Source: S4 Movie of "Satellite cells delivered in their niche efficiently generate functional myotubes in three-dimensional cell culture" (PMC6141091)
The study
The authors embed mouse or human muscle cells in 3D gels of collagen I, fibrin or PEG-fibrinogen and compare how the cells grow and differentiate. Collagen and fibrin gels are set between two flexible silicone posts that mimic tendons and put the gel under tension along one axis.

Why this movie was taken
It is the fibrin gel case for satellite cells (muscle stem cells) left in their niche on the muscle fibre. About 100 freshly isolated soleus fibres from adult mice (probably C57BL10) were put in a 100 µl gel, then kept 10 days in proliferation medium and 3 days in differentiation medium; the label "Prolif: 10 days / Diff: 3 days" gives this culture age, not movie time. The view appears to be plain transmitted light, with no fluorescent marker; the tint is not a stain as far as is stated. A title card comes first, and there may be more than one view. Arrows are added by the authors. Frame interval and scale are not given.

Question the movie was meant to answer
What has formed in the fibrin gel by this stage, and does anything in the gel or its supports move or stay still?

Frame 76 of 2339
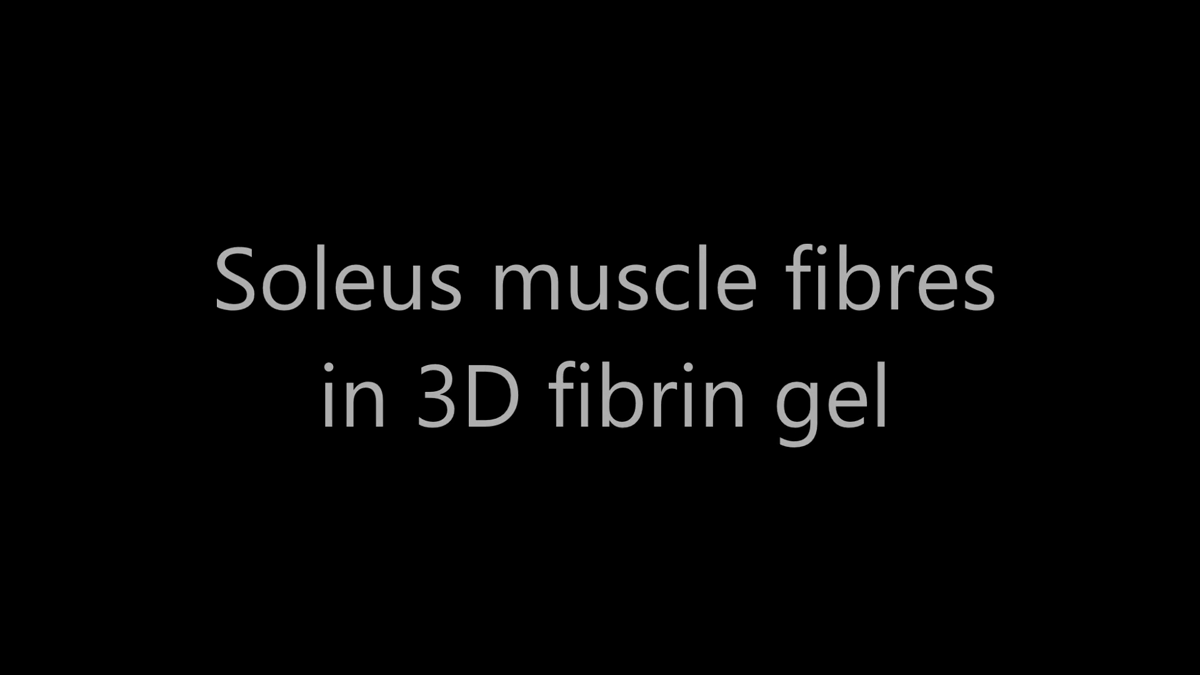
The system is adult mouse soleus muscle fibres set in fibrin with their satellite cells still in place, between the fibre membrane and the basal lamina. In muscle, those cells stay quiescent until injury or isolation activates them; they then leave the fibre, divide as MyoD-expressing myoblasts and, when mitogens fall, exit the cell cycle and fuse into multinucleated myotubes. Fibrin suits this because it is the provisional matrix of a wound: cells bind it through integrins, pull on it and degrade it with plasmin and other proteases, making room to spread.

The two flexible posts act as tendons. Cells pulling on an anchored gel build tension along the axis between the posts, which in other engineered muscle aligns myotubes. If myotubes assemble sarcomeres and couple membrane excitation to calcium release, they may twitch spontaneously, and strong, coordinated twitches could bend a post. Steady cell traction would instead hold a post bent without rhythmic movement.

Ten days of proliferation and three of differentiation should allow fusion, and probably some contractile maturation. This frame is only the title card, naming soleus fibres in 3D fibrin, so it shows no cells; whether myotubes formed, and whether anything moves, remains open.

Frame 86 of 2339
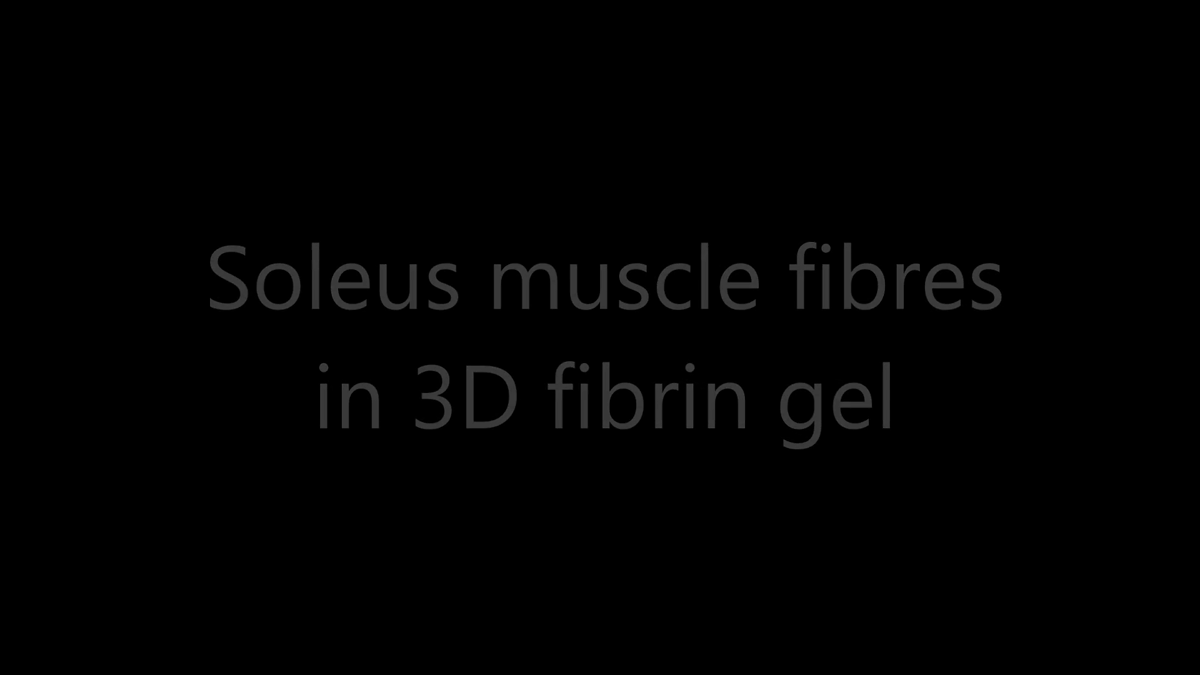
The muscle culture has not come into view yet: only the title card is fading out, so this interval tells us nothing about the fibres, their satellite cells or the posts, and the earlier questions stand.

One point matters for reading what comes next. Each embedded soleus fibre is itself a mature, sarcomere-filled cell, so elongated structures in the gel could be surviving original fibres rather than new myotubes. In other cultures, isolated adult fibres often hypercontract and degenerate over days, while the progeny of their satellite cells spread and fuse nearby. After 13 days, thin, branching or densely packed cells running along the axis between the posts would therefore probably be new growth, whereas short, dark, rounded-up remnants would suggest dead original fibres. Without a marker, transmitted light alone can only make that distinction likely, and twitching would show working contractile machinery without proving which cells own it.

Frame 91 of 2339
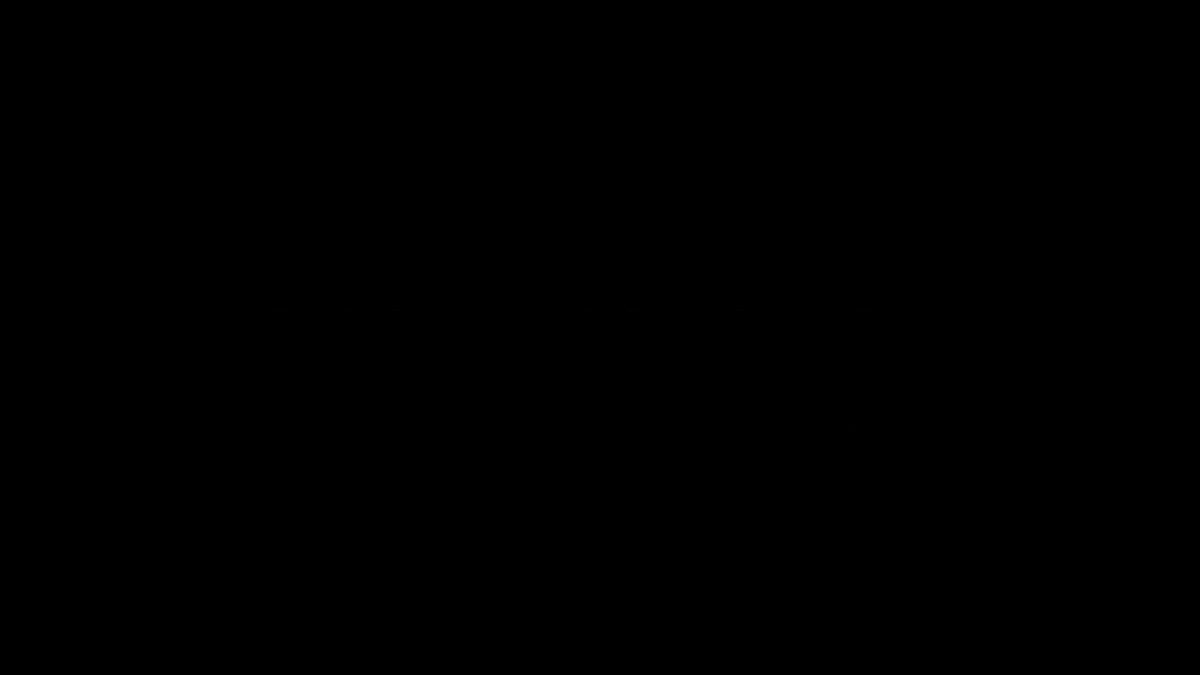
The muscle culture is still out of sight: the title has gone and the frame is blank, so this interval says nothing about the fibres, their satellite-cell progeny or the posts. The blank is an edit between title and recording, not a quiet period in the tissue.

When the gel appears, the extent of any movement will be informative. Adult skeletal fibres are electrically separate, and in other cultures, young myotubes often twitch each at its own rhythm. Local, unsynchronised twitches would therefore fit independent cells, whereas a whole bundle shortening together would suggest that its cells are electrically coupled or that a few strong ones drag their neighbours through the fibrin. A post that stays still would not rule out contraction, since scattered or poorly aligned twitches may be absorbed by the soft gel before they reach it.

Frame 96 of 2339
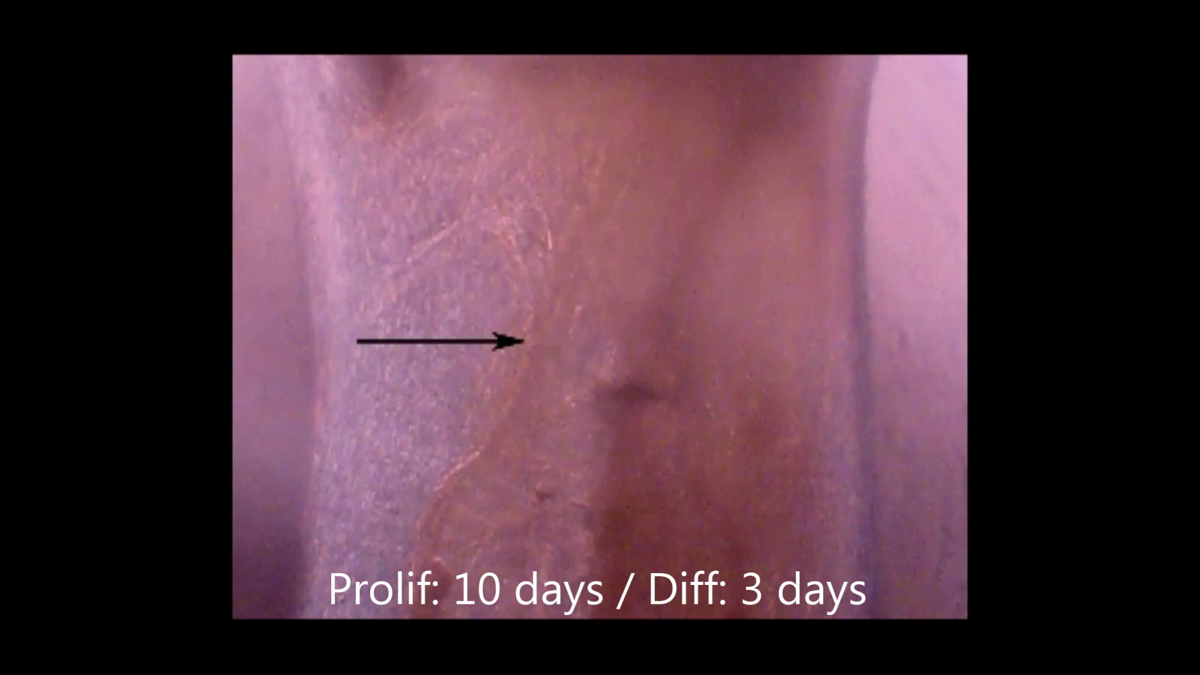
The muscle culture finally comes into view as one continuous tissue, and its cells have probably pulled the fibrin into a compact band. Its free edges bow inward to a waist, the shape an anchored gel takes when cells pull on its matrix from within. The fine, dense texture, partly streaked along the band, fits a large cell population, probably satellite-cell progeny, since about 100 fibres alone would hardly fill the gel. At this magnification single myotubes and surviving original fibres cannot be told apart, so my earlier shape criteria cannot be applied yet.

The arrow marks a curved strand, possibly a bundle of aligned cells, though a fold in the remodelled fibrin would look similar. It curves across the band, so any force it makes would be only partly axial. The tissue around the dark crease beside it may shift slightly while the surroundings hold still. That hints at local contraction, but only repetition would establish a twitch. No post is clearly identifiable.

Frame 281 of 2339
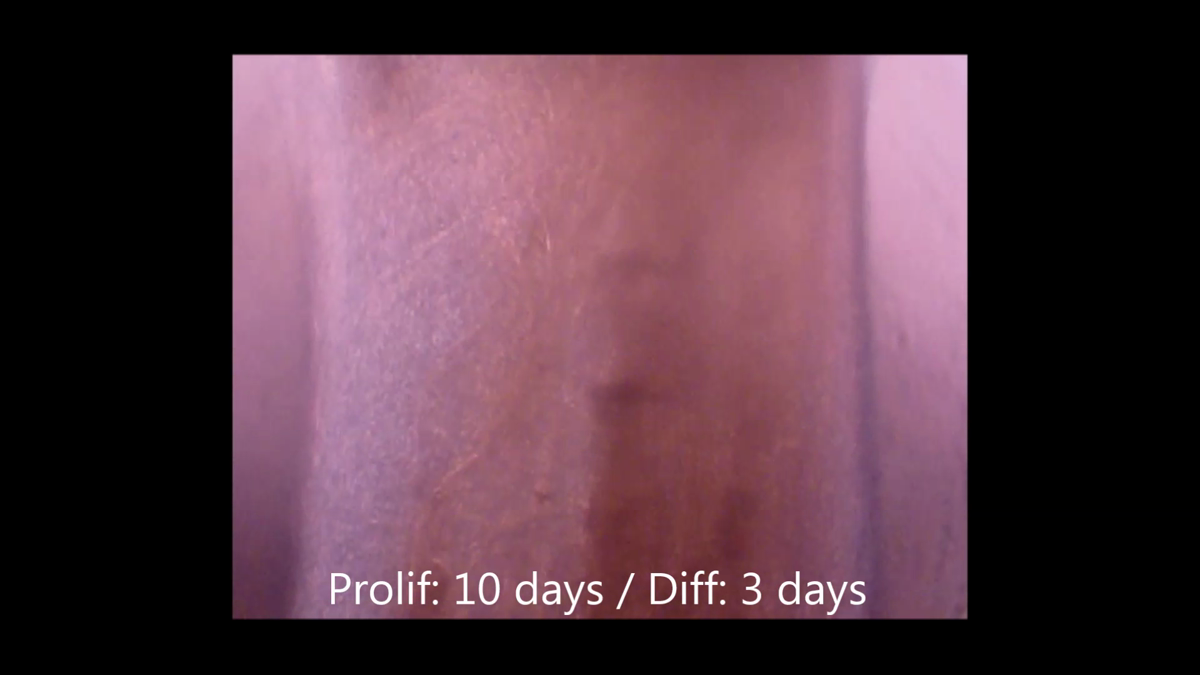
Muscle cells inside the band are twitching. The tissue at the dark crease jerks obliquely along the band and returns about six times in this view, at irregular intervals, by no more than about 2% of the band's width. The arrowed strand follows by less, and the pale granular margin barely moves. That falling-off from a centre near the crease is what local shortening would produce in tissue held at its edges; a nudge to the dish would carry everything equally. My earlier hint of contraction beside the crease is therefore confirmed.

Most displacements are brief, as when calcium is released and pumped back into the sarcoplasmic reticulum, but one is held much longer before it releases. It may be several twitches fused together, or several cells firing in succession. The waist and free edges keep their shape, so these pulls ride on steady traction. Twitching needs working sarcomeres, so functional myotubes are likely, although surviving original fibres could contribute.

The late fading of the strand is a second view dissolving in. Its crease resembles the first one displaced along the band, so this is probably the same construct repositioned. No post is clearly identifiable.

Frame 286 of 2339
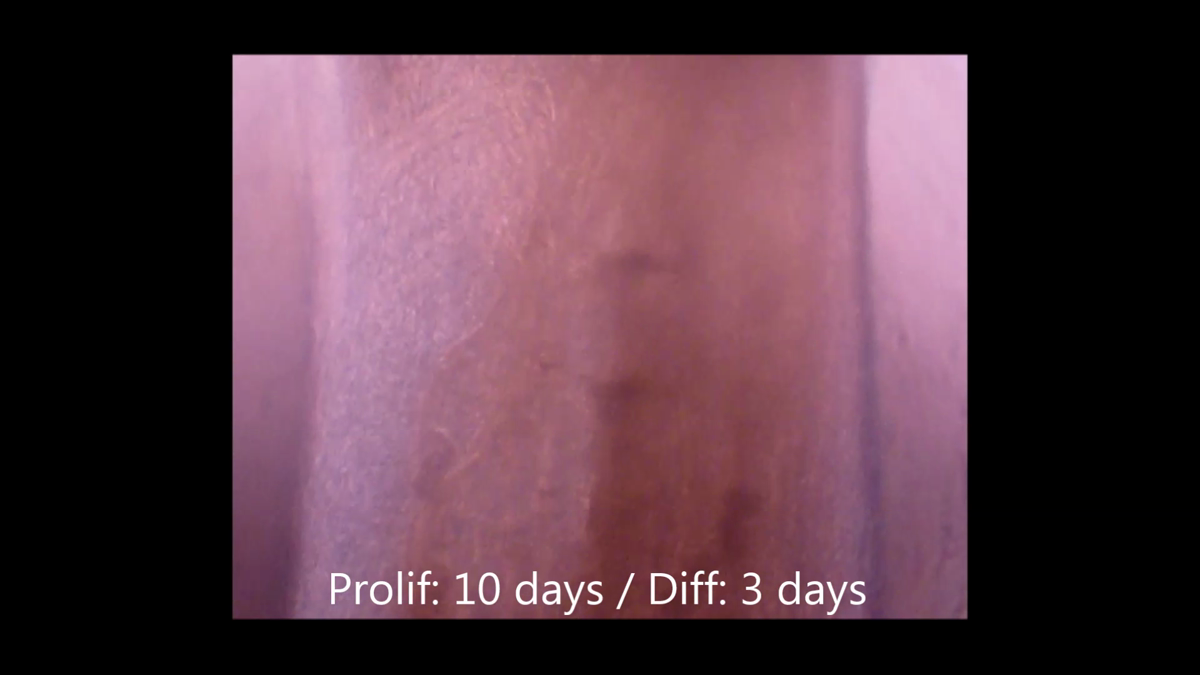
The muscle construct shows no contraction that can be separated from the edit. The second view is still replacing the first, so the fading crease and the strengthening one are overlapping images, not tissue closing and opening. My guess that this is the same construct repositioned gains support: the crease and a small dark spot beside it reappear displaced by about the same distance along the band. A twitch would more likely strain the tissue unevenly.

The incoming view suggests mixed cell orientation. Fine streaks curve in an arc on one side of the band, while fainter ones on the other side run closer to its length. Elongated cells or myotubes, with the fibrin they have remodelled, could produce both. Cells in the arc would spend part of any force across the band, whereas axial ones would pull toward the supports. Without resolved myotubes or an identifiable post, fusion and force transmission remain unproven.

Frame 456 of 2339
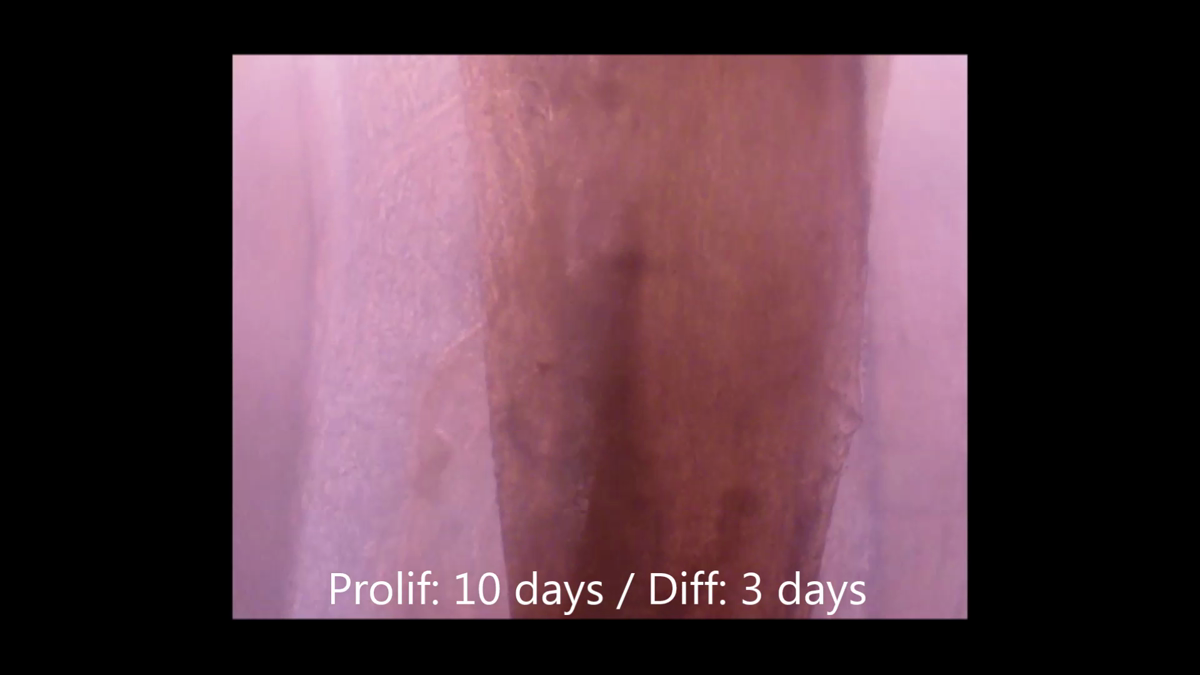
The muscle construct keeps twitching while the second view is fully visible. The crease and the tissue around it tug obliquely along the band and return at least five or six times, the dark clump follows by less, and the outer margins hardly take part. The movement again fades with distance from the crease, now in its new position, so its source travels with the tissue and is not an imaging wobble. Nearly the whole visible patch moves in step, which means either that several myotubes fire together or that a strong group drags its neighbours through the shared fibrin.

The tissue is uneven in density. A darker, axially streaked region meets a paler, granular margin along a sharp, curved border, suggesting that cells and fibrin have compacted into a denser layer there, although a fold would look similar. The denser side moves more, which fits contractile cells being concentrated in it. The dark clumps might be remnants of original fibres, but cell aggregates are equally possible.

The abrupt appearance of a narrow, tapering band with a puckered edge is another dissolve, not contraction. It probably shows another region or construct, and whether it is tissue near a post remains unclear.

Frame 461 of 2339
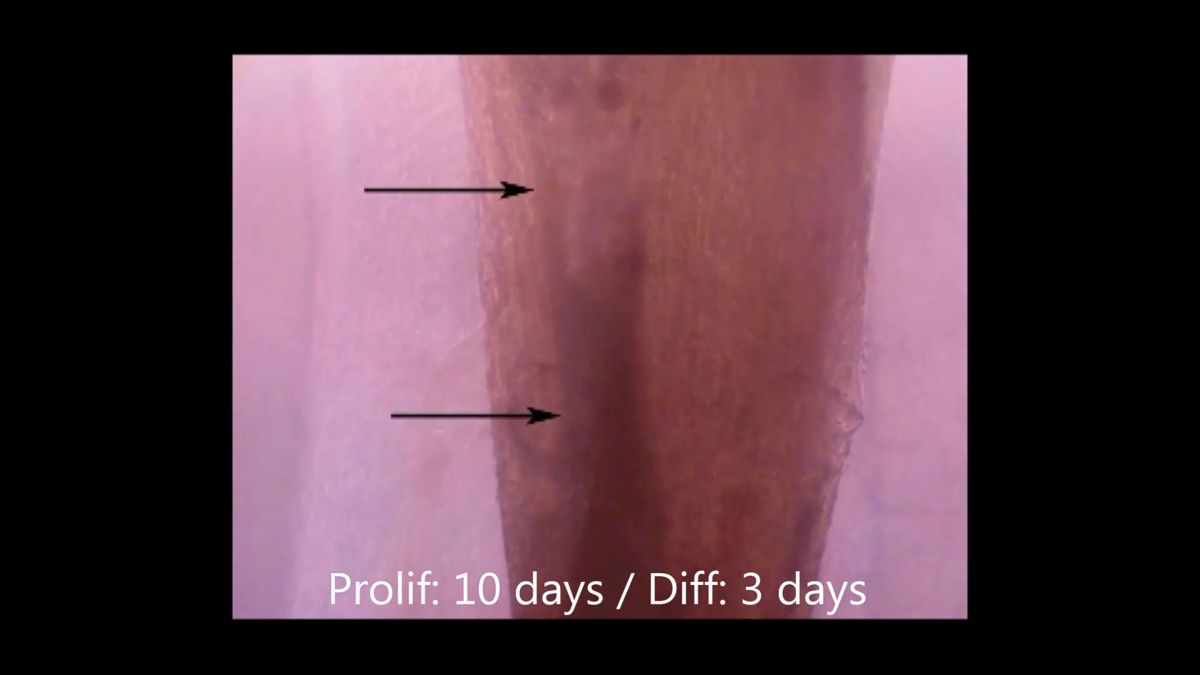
The muscle construct shows no contraction in this interval: the band's free edges and its puckered notch hold position while the outgoing view fades. The paler granular material beside the band belonged to that view, so it is not loose tissue around this one.

Fine bright streaks now stand out along one free margin, running nearly parallel to it. They fit elongated cells or young myotubes lined up with remodelled fibrin. In other anchored gels, cells near a free edge align this way because the matrix can shrink sideways but is held lengthwise. The dark, blurred core is probably thicker or folded tissue, though something out of focus behind it would look similar.

The authors' two arrows point into the tissue between this margin and the core, perhaps marking where to watch for twitching. If both sites later move together, that would suggest coupled cells or drag through the shared matrix. The taper could lead toward an anchor, but no post is identifiable.

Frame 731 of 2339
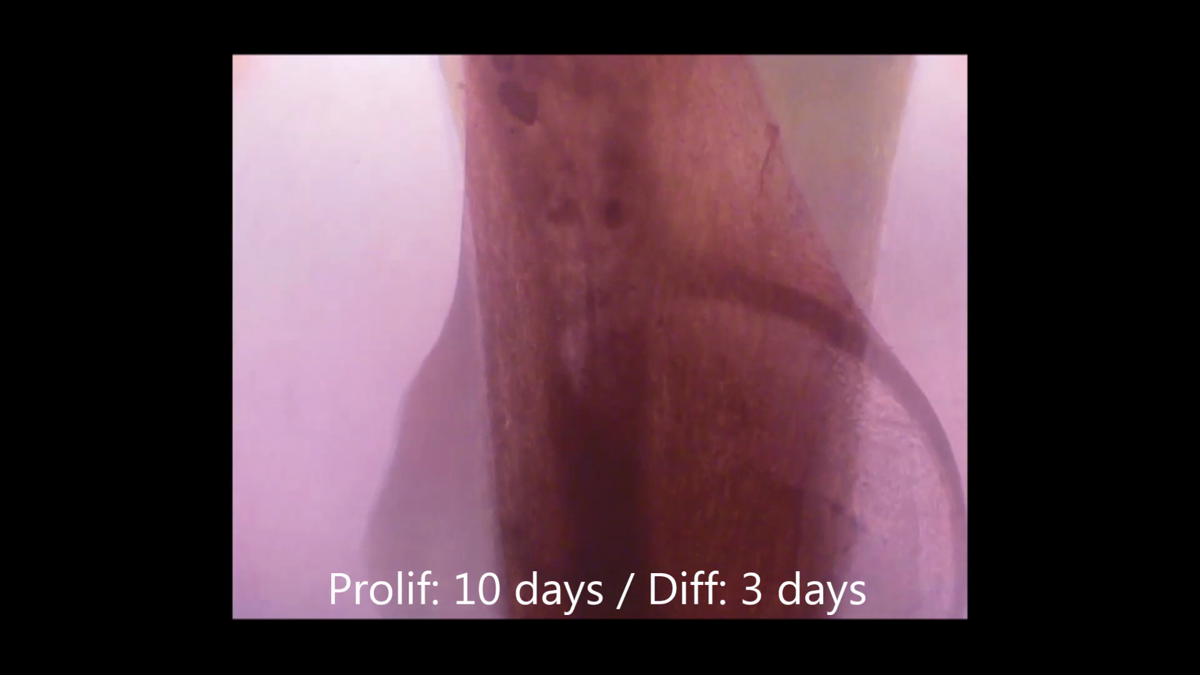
The muscle construct twitches repeatedly along its axis here. It is quiet at first, with only one small tug, and then someone moves the sample: core, clumps and crease all slide the same distance along the band with smearing, far more than any twitch. Once that stops, the tissue jerks back and forth along the band at least eleven times. The clumps and the streaks beside the core move most, the streaked tissue on the other side less, and the notched margin scarcely shares the single jerks. Such shear between neighbouring strips cannot come from the dish moving; it fits aligned myotubes shortening more strongly on one side.

The tissue near the two arrowed sites moves in step, so its cells are either excited together or mechanically dragged through the common matrix. Fine axial streaks run on both sides of the core, and the motion follows their direction, which strengthens the case that they are elongated contractile cells. The core ends at a paler zone of streaks and dark clumps and is probably thick, compacted or folded tissue.

In the final dissolve, the incoming tissue flares around a curved rim and a smooth, pale shape, the best candidate yet for tissue gripping a post.

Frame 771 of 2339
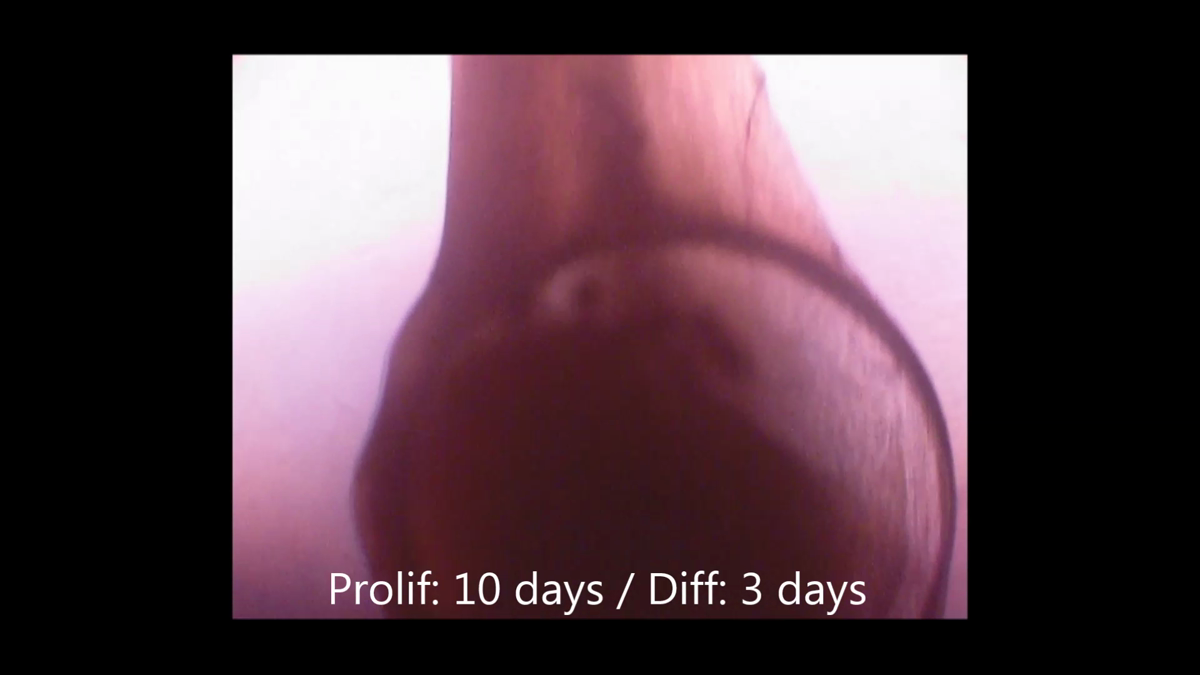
The muscle construct now shows its anchorage: the band flares into a broad bulb around a smooth, dark-rimmed curve, probably the end of a post gripped by cells and remodelled fibrin. This supports my post candidate, though a rim of thick tissue could look similar. Axial streaks and a fine strand run toward the rim, a layout that would let aligned cells pull directly on the support.

Once the dissolve clears, the rim rocks slightly along the band and back, about the size of the twitches seen farther along, so the pull of the myotubes may reach the support. Then the rim, strand and bulb lurch together toward the band, more than ten times as far, with smearing along that same axis. The lighting gradient stays put, so the sample moved rather than the picture being recropped. A shift this large and this uniform throughout the visible tissue is most likely someone moving the stage. A contraction should be smaller, relax and recur.

